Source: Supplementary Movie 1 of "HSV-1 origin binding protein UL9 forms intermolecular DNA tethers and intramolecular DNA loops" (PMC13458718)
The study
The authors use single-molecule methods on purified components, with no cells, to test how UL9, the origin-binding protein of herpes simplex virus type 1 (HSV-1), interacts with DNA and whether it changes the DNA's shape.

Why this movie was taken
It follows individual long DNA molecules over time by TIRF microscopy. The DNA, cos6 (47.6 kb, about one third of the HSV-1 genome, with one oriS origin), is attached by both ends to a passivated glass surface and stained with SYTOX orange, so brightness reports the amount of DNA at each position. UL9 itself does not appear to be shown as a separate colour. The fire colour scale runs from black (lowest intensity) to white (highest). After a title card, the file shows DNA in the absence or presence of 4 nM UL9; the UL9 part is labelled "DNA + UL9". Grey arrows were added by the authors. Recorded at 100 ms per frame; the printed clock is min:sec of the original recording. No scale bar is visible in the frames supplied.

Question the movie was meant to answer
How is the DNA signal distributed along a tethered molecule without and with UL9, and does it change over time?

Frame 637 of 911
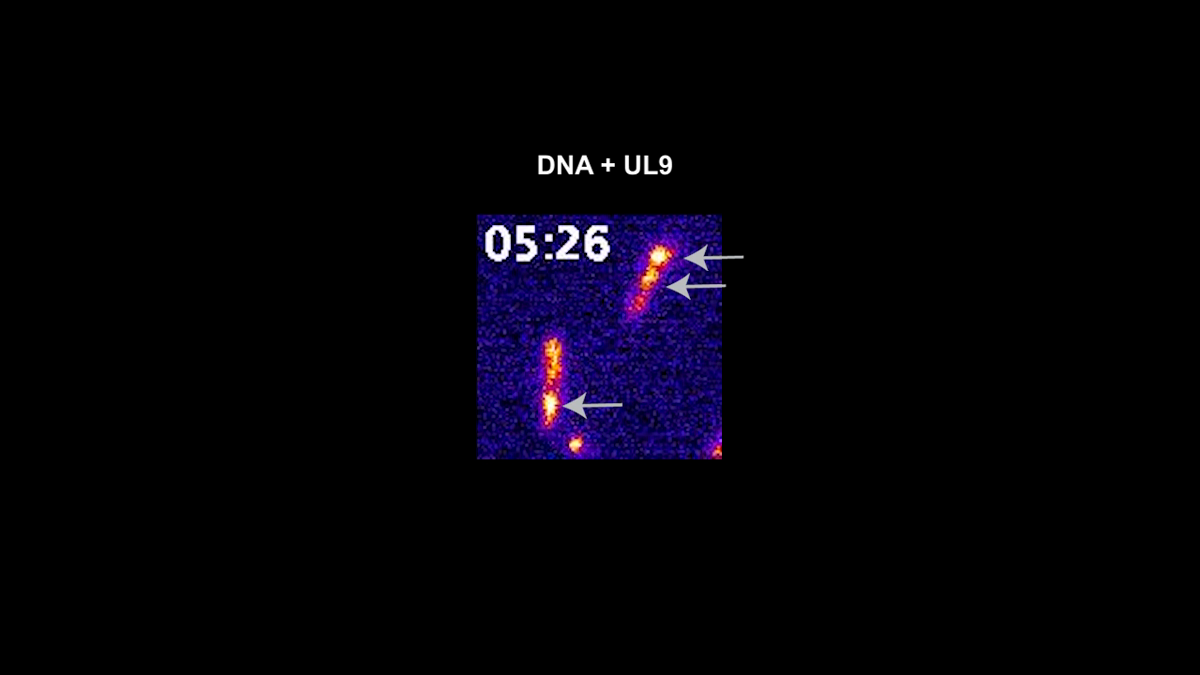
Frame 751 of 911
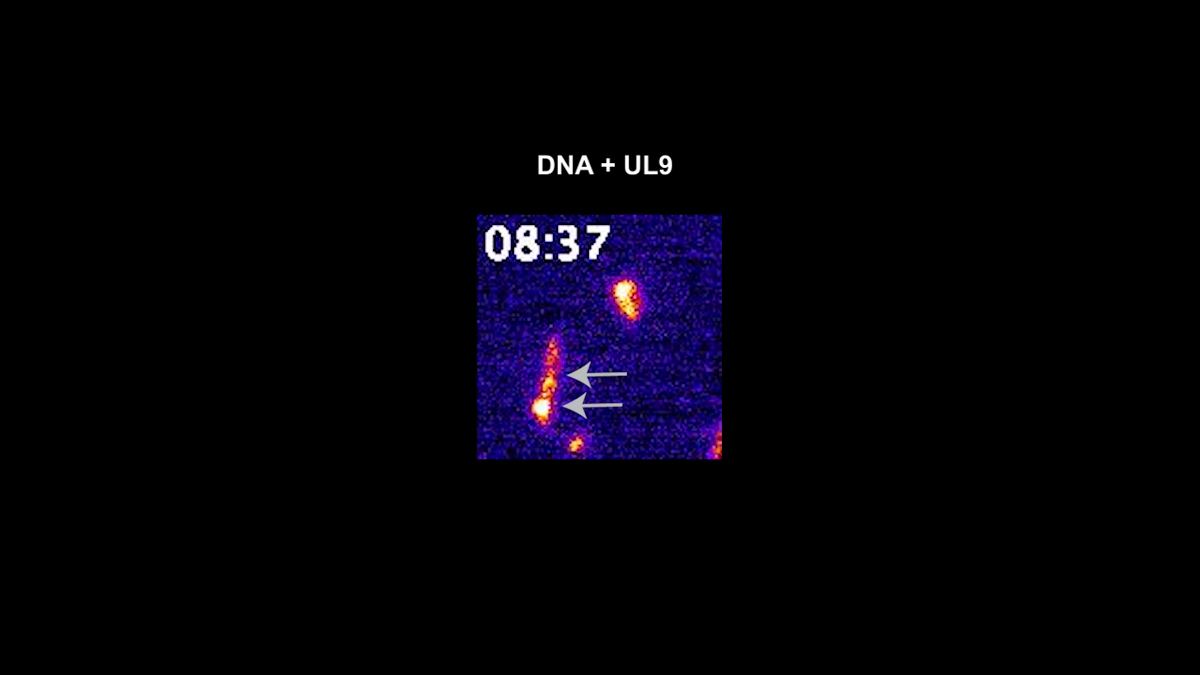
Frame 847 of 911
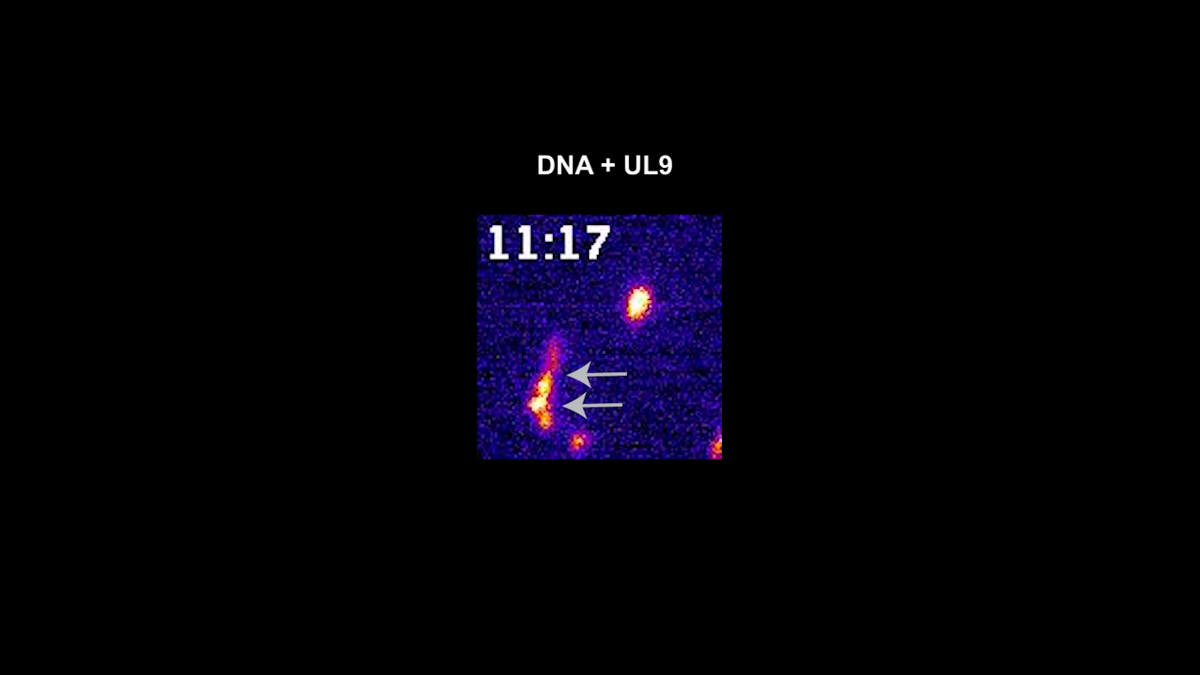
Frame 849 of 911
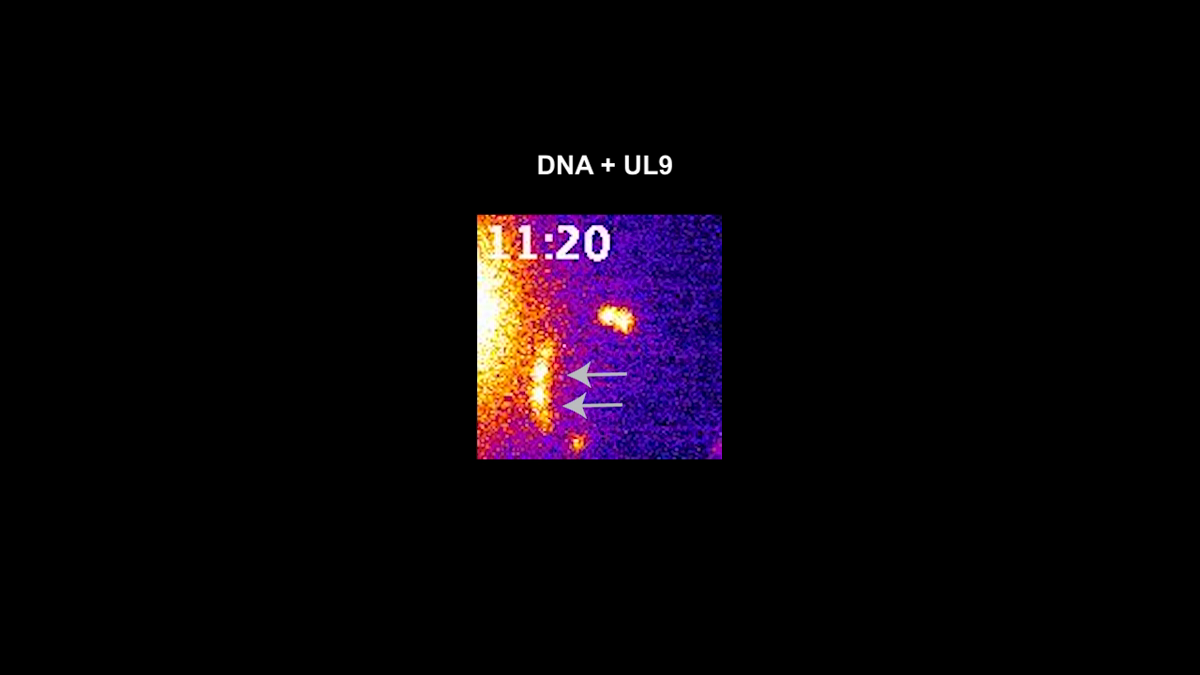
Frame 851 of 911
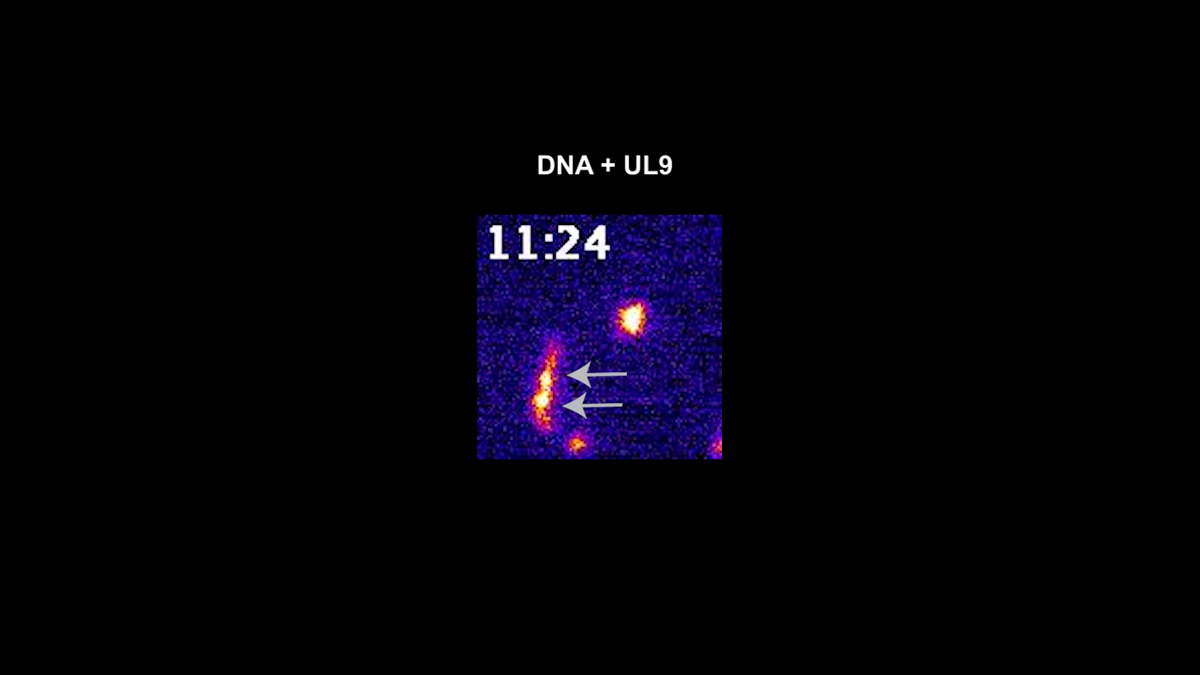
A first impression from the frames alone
One DNA focus lasts almost eight minutes at nearly one place, while bare DNA reshuffles within seconds. The focus is present in nearly every image from about 5:13 to 13:04 and keeps roughly a third of the signal beside a dimmer arm. No bare molecule here held a concentration for comparable time, though the control lasts only 3:50. A UL9-bridged loop is the simplest reading. A pinned plectoneme or surface adsorption of a coil could look the same, because UL9 is not visible and the focus later behaves as if stuck.

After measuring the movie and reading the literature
Lasting DNA clump, later perhaps stuck to glass
With the viral protein UL9 present, one DNA molecule keeps a bright clump at nearly one height for almost eight minutes, as the authors already show, but about 100 seconds in it jumps roughly 0.3 micrometres sideways and never returns, so its later stillness may come from sticking to the glass.

Labelled UL9 is not visible in this movie, and there is no 13-minute control or nicked DNA, so no cause can be proved here. What can be tested is whether the focus is real, how long it lasts and how it moves.

Slack DNA held at both ends rearranges constantly, so a bright spot that stays suggests something holds the DNA together. In the one UL9 molecule that can be measured in full, the brightest point lies within 12 pixels of one height in 139 of 141 frames from 629 to 911. Over windows as long as the control, occupancy is 100%, against 62% and 51% for the two bare molecules and 52% for the same DNA earlier. The authors' arrows had to be cropped out, because they imitate a perfectly steady band. The focus flickers on in frames 615 and 619, is lost, and is steady from 631. It gains signal, from 24% to 40-46% of the molecule, while the upper end dims.

This is the paper's own point. Its arrows mark the focus, its text calls such loops static, and Supplementary Fig. 5B appears to show the same molecule for ten minutes. Its legend includes ATP, which the movie caption omits. The finding is not new.

One qualification emerged. Between frames 681 and 683 the focus jumps about 10 pixels sideways (about 0.3 micrometre, judged from the figure's scale bar) and does not return, while a fixed spot moves less than one pixel. No comparable step appears in nine bands of two bare molecules or earlier in the same DNA. The shift is largest at the focus and fades towards both ends, as a new anchor there would produce. Surface contact is an inference, and some measurements speak against a rigid one: jitter falls only from 2.0 to 1.5 pixels, the lower end becomes noisier, and the focus later creeps about 4 pixels along the DNA. The focus was already quieter than that DNA had been before it formed, so capture is not needed for most of its stillness.

The excess DNA, roughly 8-14 kilobases if brightness is taken at face value, exceeds the 2 kilobases seen in tweezers. Height above the glass and display scaling could inflate it, so this only hints at several bridges. Supercoils can also form spots on bare dyed DNA, but the dyed control held none.

I favour a UL9-held clump that later touched the glass, at about 55%. It is one molecule.

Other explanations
1. A UL9 clump with no surface contact; the step is a change of bridge or of the lower tether (about 15%). For: the lower end also shifts about 5 px and gets noisier; the focus creeps 4 px. Against: shift is largest at the focus, not at the end.
2. Surface adsorption from the start, UL9 not needed (about 12%). Against: about 87 s of steady focus before the step; no lasting focus in 2 of 2 bare DNAs, though only 230 s each.
3. UL9 aggregate collecting DNA (about 10%). UL9 is invisible here; the paper mentions excluding aggregates from another analysis.
4. Pinned plectoneme from SYTOX Orange supercoiling (about 6%). Known on bare double-tethered DNA and lost on nicking; cos6 ends carry two biotins, so twist could be trapped. Against: the dyed control held no focus.
5. Chance fluctuation or image artefact (about 2%): occupancy 1.00 against at most 0.62; fixed spot steady; no repeated frames in the stretch checked, 441-519.

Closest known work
Nearest: PMC13458718 (source; opened), which arrows the same focus and calls it a static UL9 loop; left as new is only the sideways step in one molecule and the measured comparison with bare DNA. PMC6301789 (opened by search words): SYTOX Orange plectonemes on double-tethered bare DNA, position set by sequence, lost on nicking; similar look, protein-free. PMC6881171 (opened by search words): cohesin bridges formed in a single capture step; same bridging idea, other protein. PMC4725763 (opened by search words): SMC clusters condense DNA by bridging loops; flow-stretched DNA. PMC13483431 (opened by search words): UL9 structure; no loop lifetimes found in the passages read.

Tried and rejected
Kymographs that included arrow tips (false straight bands) and an automatic arrow mask that erased focus pixels were discarded. Stage drift as cause of the step: rejected by the fixed spot. Threshold dependence of the step: rejected. The upper UL9 molecule was not used as a replicate for persistence because arrows overlie it; in the cropped part it showed no comparable persistence (occupancy 0.54), which cannot be read as a true negative. The match to Supplementary Fig. 5B could not be computed because the figure is not on disk.

